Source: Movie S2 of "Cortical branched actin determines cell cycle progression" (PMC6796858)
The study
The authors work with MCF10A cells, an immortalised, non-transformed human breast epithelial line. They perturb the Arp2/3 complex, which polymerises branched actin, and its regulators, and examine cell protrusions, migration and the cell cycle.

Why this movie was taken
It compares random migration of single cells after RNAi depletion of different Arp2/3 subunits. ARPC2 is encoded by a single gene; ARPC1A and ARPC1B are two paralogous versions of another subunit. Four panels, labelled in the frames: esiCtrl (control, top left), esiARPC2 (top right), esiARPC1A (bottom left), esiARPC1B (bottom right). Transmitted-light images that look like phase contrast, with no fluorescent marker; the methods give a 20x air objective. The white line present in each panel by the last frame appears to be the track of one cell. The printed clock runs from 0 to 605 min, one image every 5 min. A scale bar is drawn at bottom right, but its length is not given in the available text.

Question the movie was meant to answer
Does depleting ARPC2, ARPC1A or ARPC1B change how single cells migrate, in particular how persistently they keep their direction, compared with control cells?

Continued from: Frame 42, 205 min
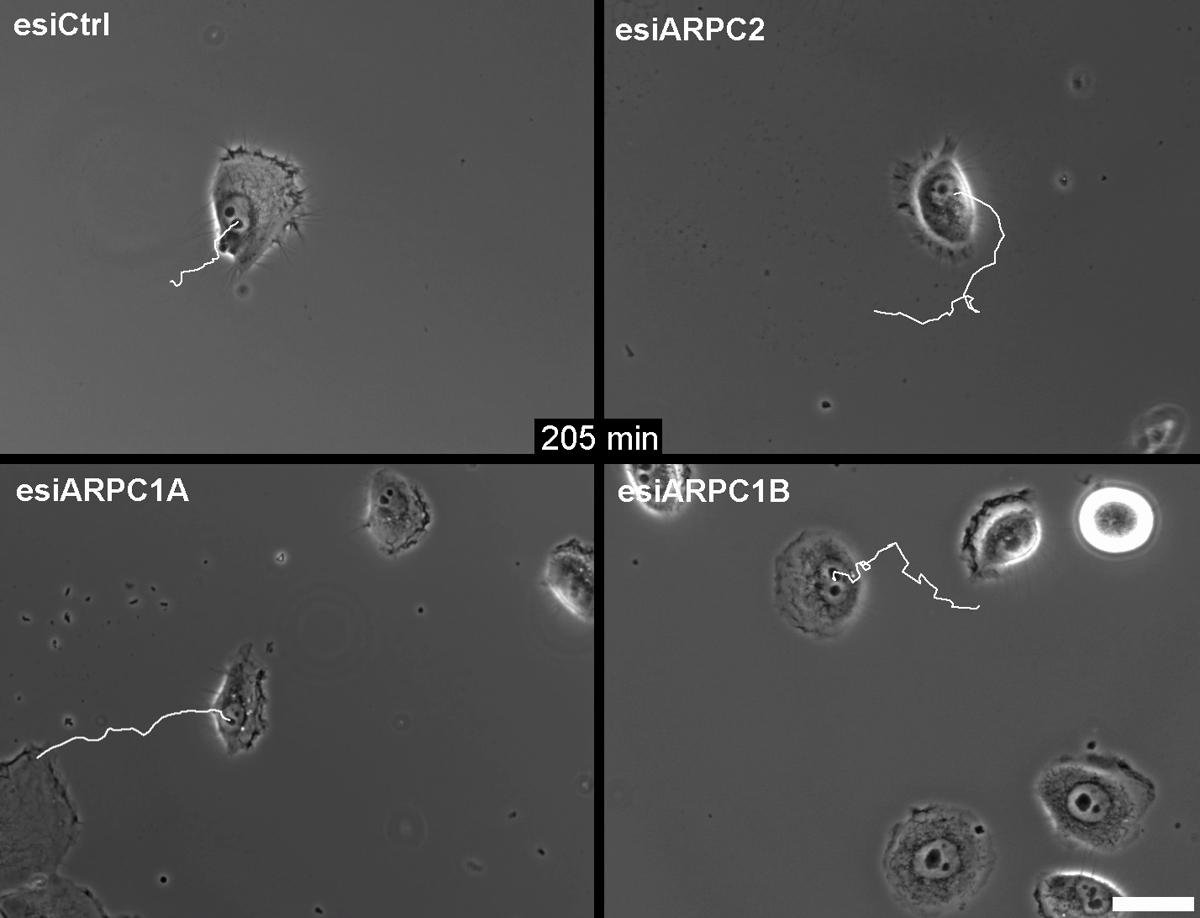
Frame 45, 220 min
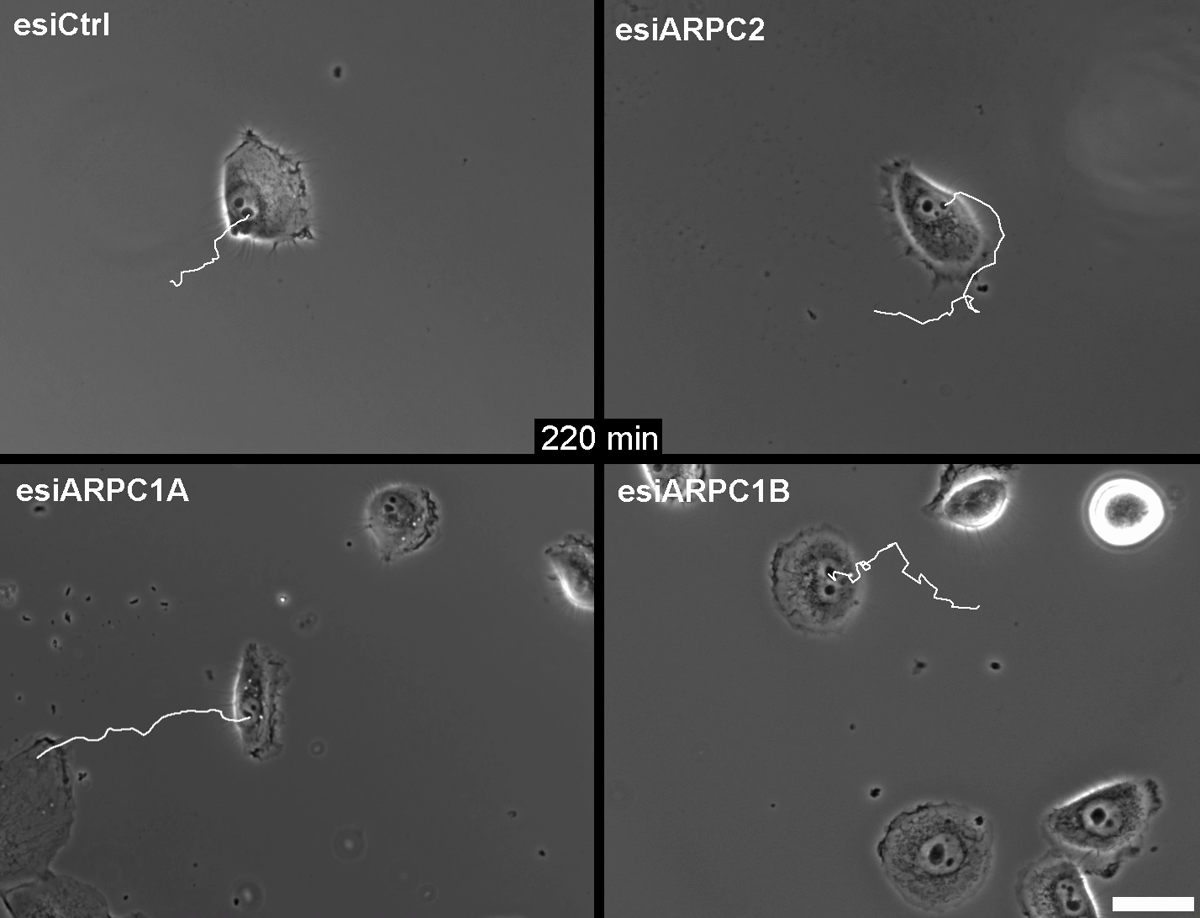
Turning without splitting the front is clearest in the freed ARPC1B-depleted cell. Its ruffled crescent stays whole but swings by roughly a right angle between 210 and 220 min, after the body briefly narrowed, and the smooth rear trailing retraction fibres swings round to stay opposite. This cell keeps polarity but not heading, whereas the tracked one stays spread nearly all round and almost stationary. A third spread out at 215 min, then formed a smooth, straight rear by 220 min, with its ruffled side against a neighbour.

The ARPC2-depleted cell's contractile-looking edge rotated again and turned concave as both ends extended, keeping the spiky margin opposite and the path curving. The control cell's fan pulled in to an angular outline with pointed corners, probably where adhesions held while the margin between them withdrew. The ARPC1A-depleted cell creeps on, stretched across its course.

The rounded ARPC1B-depleted cell became slightly egg-shaped, still without a furrow about 45 min after rounding, so mitosis remains unproven.

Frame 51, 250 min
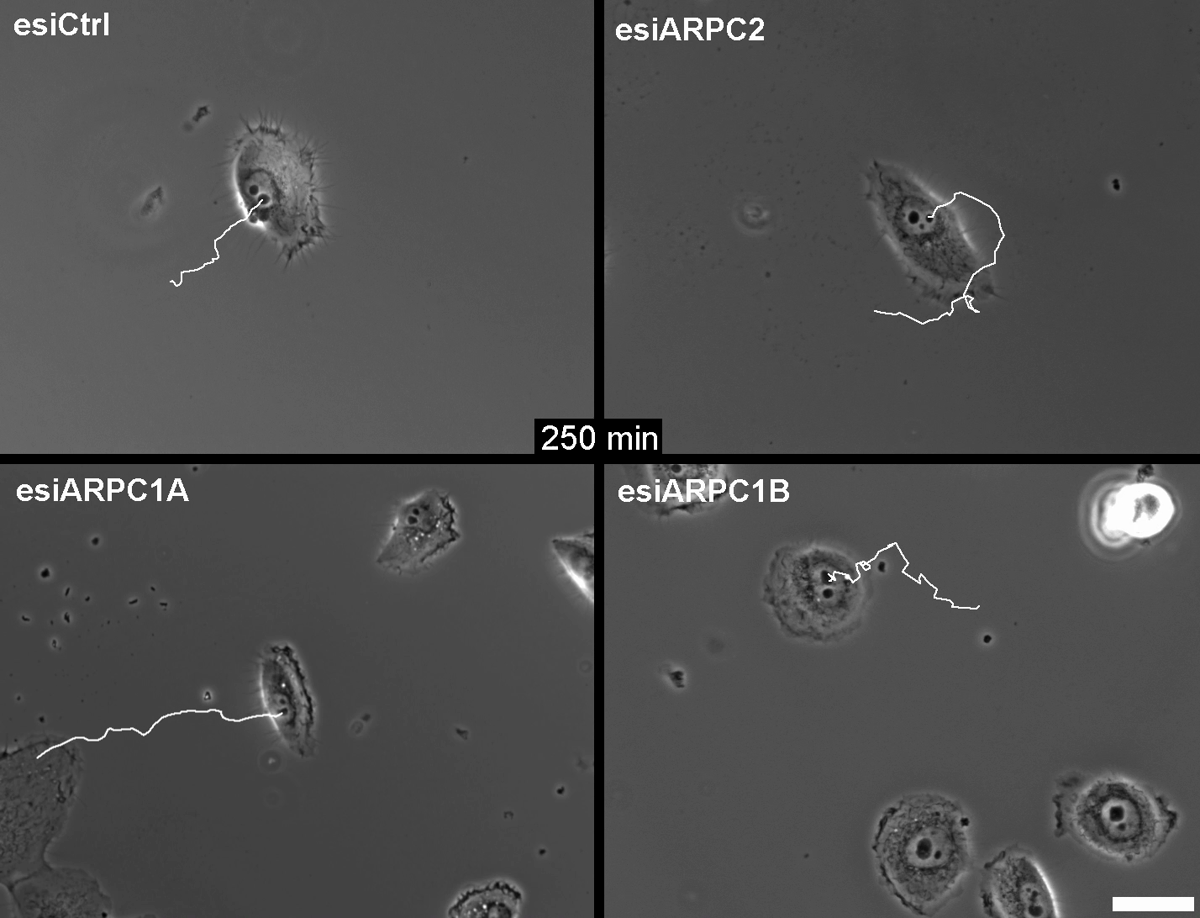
The rounded ARPC1B-depleted cell has probably divided. It stayed a smooth ball until 240 min, then by 245 min had two lobes with a cleft between them, about 70 min after rounding. This supports mitosis, although a large bleb or early death remains possible: one lobe lies out of focus, perhaps lifted off the substrate, and no separate daughters have spread yet. Because this cell seemed binucleate, its division could be abnormal.

The ARPC2-depleted cell stalls. Its two ends keep pulling apart along the spiky margin, stretching the body across its former course while the nucleus barely moves, so its adhesions probably oppose one another. The control cell rebuilds its fan with many fine spikes, and its nucleus creeps after it.

The ARPC1A-depleted cell advances slowly behind an intact crescent; another in that condition changes from rounded to tapered. The tracked ARPC1B-depleted cell stays spread and nearly stationary. A nearby one lost its straight rear by 230 min, built another on the opposite flank by 240 min and lost that too, so that it now protrudes at opposite ends: polarity re-forms there but does not last. The fast, freed cell has crawled out of view.

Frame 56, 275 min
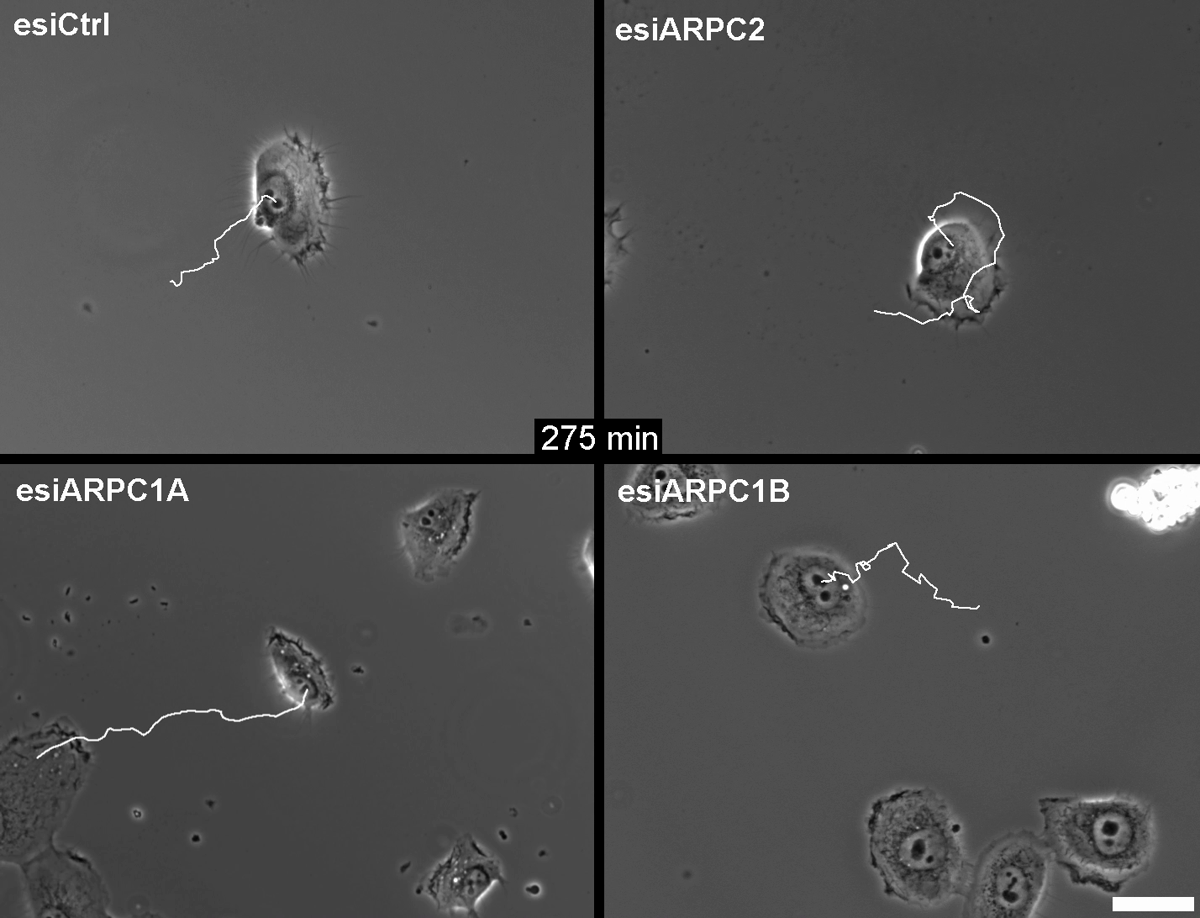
The rounded ARPC1B-depleted cell dies after what looked like cytokinesis. By 255 min its two lobes had drawn together into one outline, but a second, out-of-focus rim stayed beside the first, so the furrow may have regressed or one half may have slid over the other; this view cannot tell which. Its surface was still fairly smooth at 260 min, then blebbed all over by 265 min, and one large round bleb stood out by 270 min. Such sustained blebbing, driven by cortical contraction and membrane detachment, suggests apoptosis, perhaps after a faulty mitosis linked to its two nuclei. Violent blebbing during a failing cytokinesis remains possible, and one cell cannot implicate ARPC1B.

The ARPC2-depleted cell's tug-of-war ended abruptly. One end held until 265 min, then let go and recoiled by 270 min into a smooth, rounded rear. The nucleus followed toward the surviving spiky end, doubling back inside its own loop, so adhesion failure again set its heading.

The control cell creeps behind an intact fan and a straight rear. The ARPC1A-depleted cell keeps its crescent while tilting off course. The tracked ARPC1B-depleted cell remains spread and nearly stationary.

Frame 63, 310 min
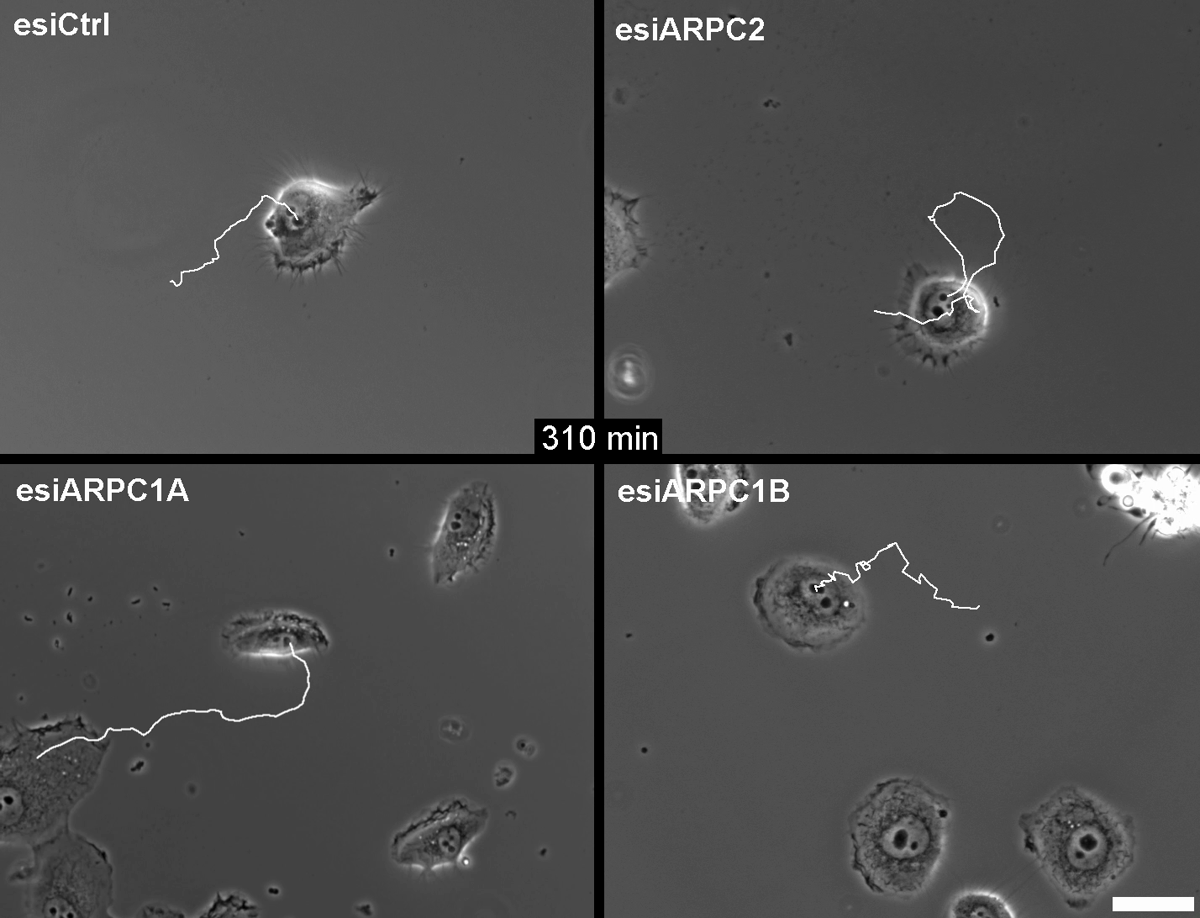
The dying ARPC1B-depleted cell now looks apoptotic. It keeps blebbing and, from about 290–300 min, extends thin, dark processes, one long and slightly beaded. In apoptotic T cells and monocytes, string-like or beaded protrusions also form once blebbing has begun, although that study did not find the beaded kind in squamous epithelial cells (PMC4490561); here the processes could partly be exposed retraction fibres.

Among the migrating cells, fronts rotate or are rebuilt. The ARPC1A-depleted cell makes its first sharp turn: its crescent stays whole but swings through roughly a right angle, with the bright rear swinging opposite. The ARPC2-depleted cell repeats its stretch-and-release cycle, drawing out two ends by 290–300 min; one holds until 305 min, then recoils into a rounded rear, sending the nucleus toward the spiky side.

The control cell loses its fan from 290 min. One held corner becomes a narrow process beside a taut edge, while spikes protrude elsewhere, so control cells turn too. The tracked ARPC1B-depleted cell stays nearly stationary, while a neighbour leaves its contact by 305 min and spreads all round.

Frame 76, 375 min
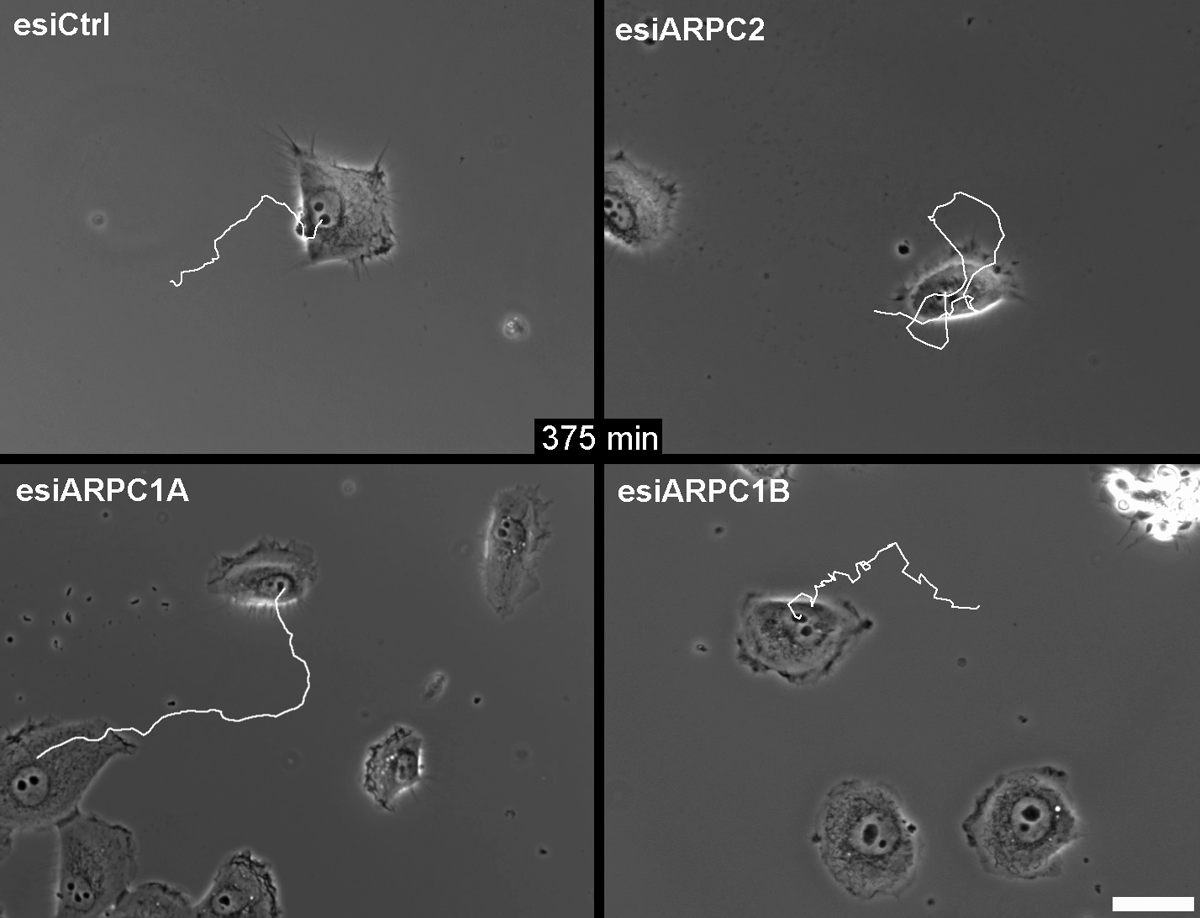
The ARPC2-depleted cell turns through most of a circle, partly by a moving rear and partly by another release. After it compacted and briefly rounded at 330–340 min, its smooth, probably contractile rear shifted to a new flank by 345 min. The body then stretched, with its lower end drawn to a taper by 355 min; by 360 min that end had recoiled, leaving a rounded rear on the side that had been the spiky front. The spiky margin re-formed opposite, and the nucleus traced a second small loop. Polarity is therefore present, but its axis drifts.

The control cell makes its former held corner the new front: the process broadened by 340 min, then the cell spread into a square with spiky corners. A tapered tail drawn out at its rear by 350 min was pulled in by 375 min, while the nucleus barely followed. The ARPC1A-depleted cell, having turned, keeps its crescent and new heading, though slowly.

The tracked ARPC1B-depleted cell formed a straight rear at 320 min, lost it by 340 min, then formed another at 355 min that shifted sides by 365 min, bending its short path. Two neighbours also gained and lost rears, so polarity is recurrent but brief here. The dying cell still blebs, its longest process now shorter.

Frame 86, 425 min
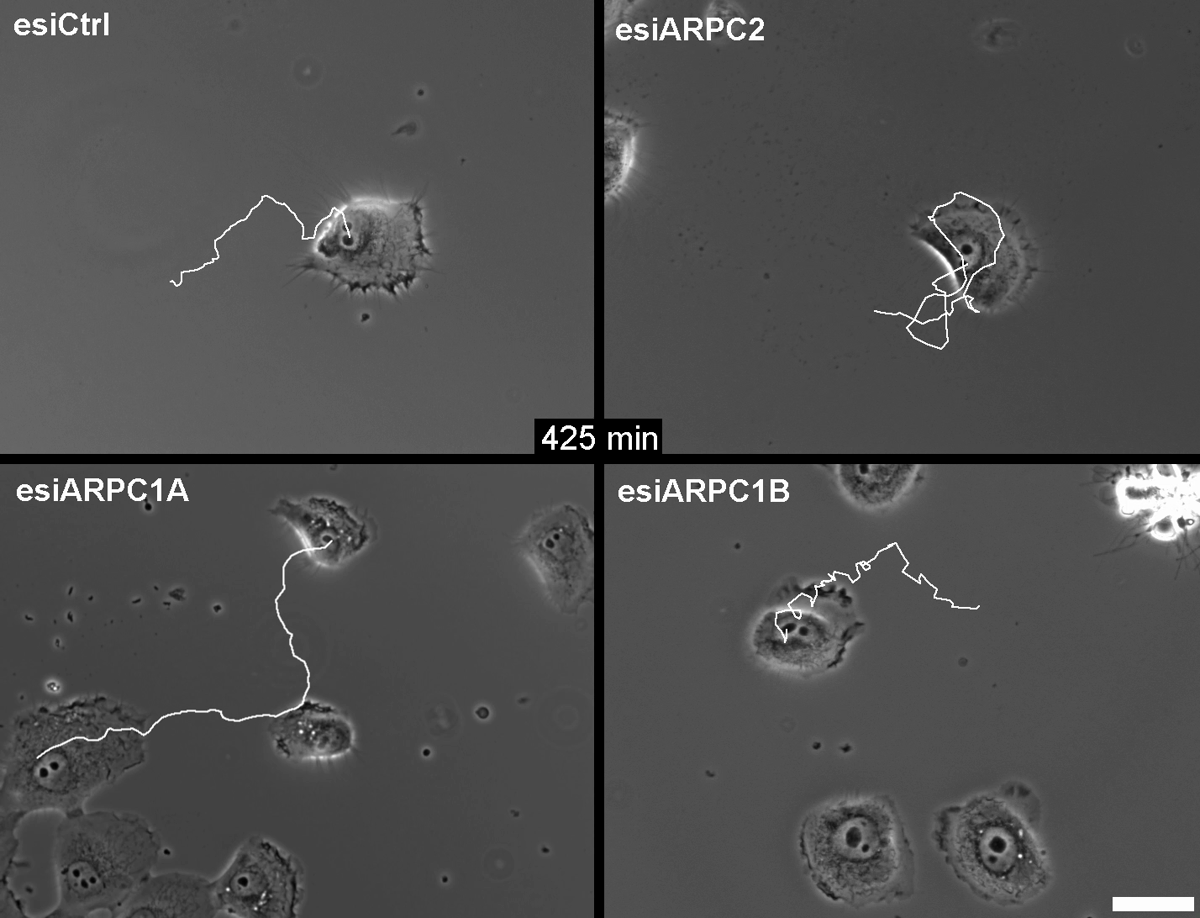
Rear release reshapes three tracked cells. The control cell stretched the upper corner of its rear into a taper until about 400 min; by 410 min it had pulled in, leaving a taut edge, and the nucleus moved off behind a persistent spiky front.

The ARPC2-depleted cell drew out a tail from 385 min, let go between 410 and 415 min, and became a crescent with a concave, probably contractile rear. Its front is now a broad, smoother fan, so this cell is not limited to spikes; residual Arp2/3 might contribute, but incomplete depletion cannot be judged here. The ARPC1A-depleted cell lost its sideways taper by 410 min, then swung its rear round and turned again, so its new heading did not last.

The tracked ARPC1B-depleted cell spread all round at 385 min, formed a straight rear by 400 min, then put its ruffles on that former rear side by 425 min. The dying cell grows several long, thin processes, again fitting late apoptosis.

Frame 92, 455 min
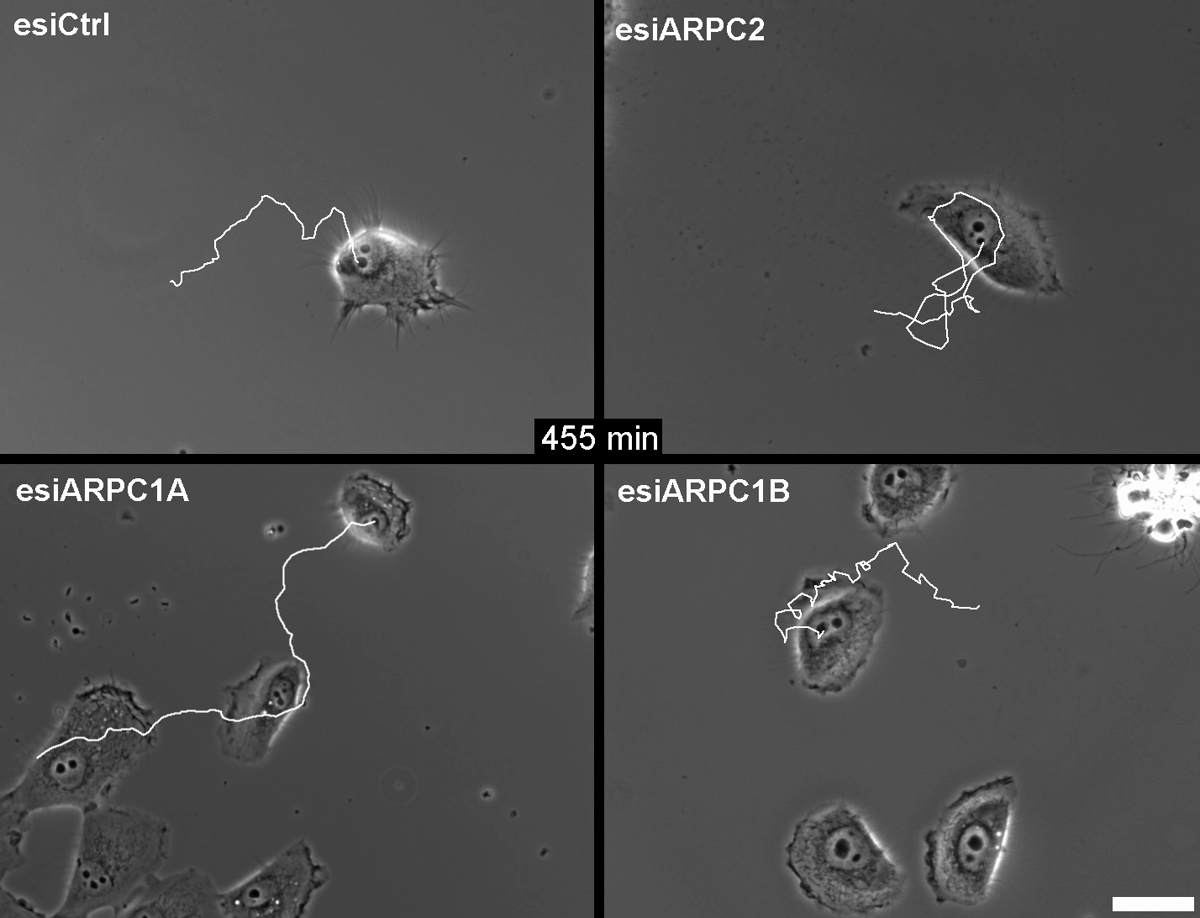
Several cells now build or move a contractile rear, and new fronts form opposite. The two lower ARPC1B-depleted neighbours show it best: by 450 min each has a smooth, straight edge on the same side and a ruffled margin opposite. One had made a brief straight edge elsewhere at 435 min, so depletion still permits symmetry breaking, but the axis is easily lost. The tracked ARPC1B-depleted cell's rear moved from one flank to the next between 430 and 445 min and faded by 455 min, the nucleus gaining little ground.

The ARPC1A-depleted cell retracted its tail by 435 min and advanced along its latest heading behind ruffles. The ARPC2-depleted cell's crescent ends pulled apart, one broadening into a process, probably another tug-of-war.

The control cell's upper corner withdrew, exposing retraction fibres, while its front pulled back between long spikes, probably held at adhesions.

The dying cell's thin processes reach farther out, favouring active extension over exposed retraction fibres.

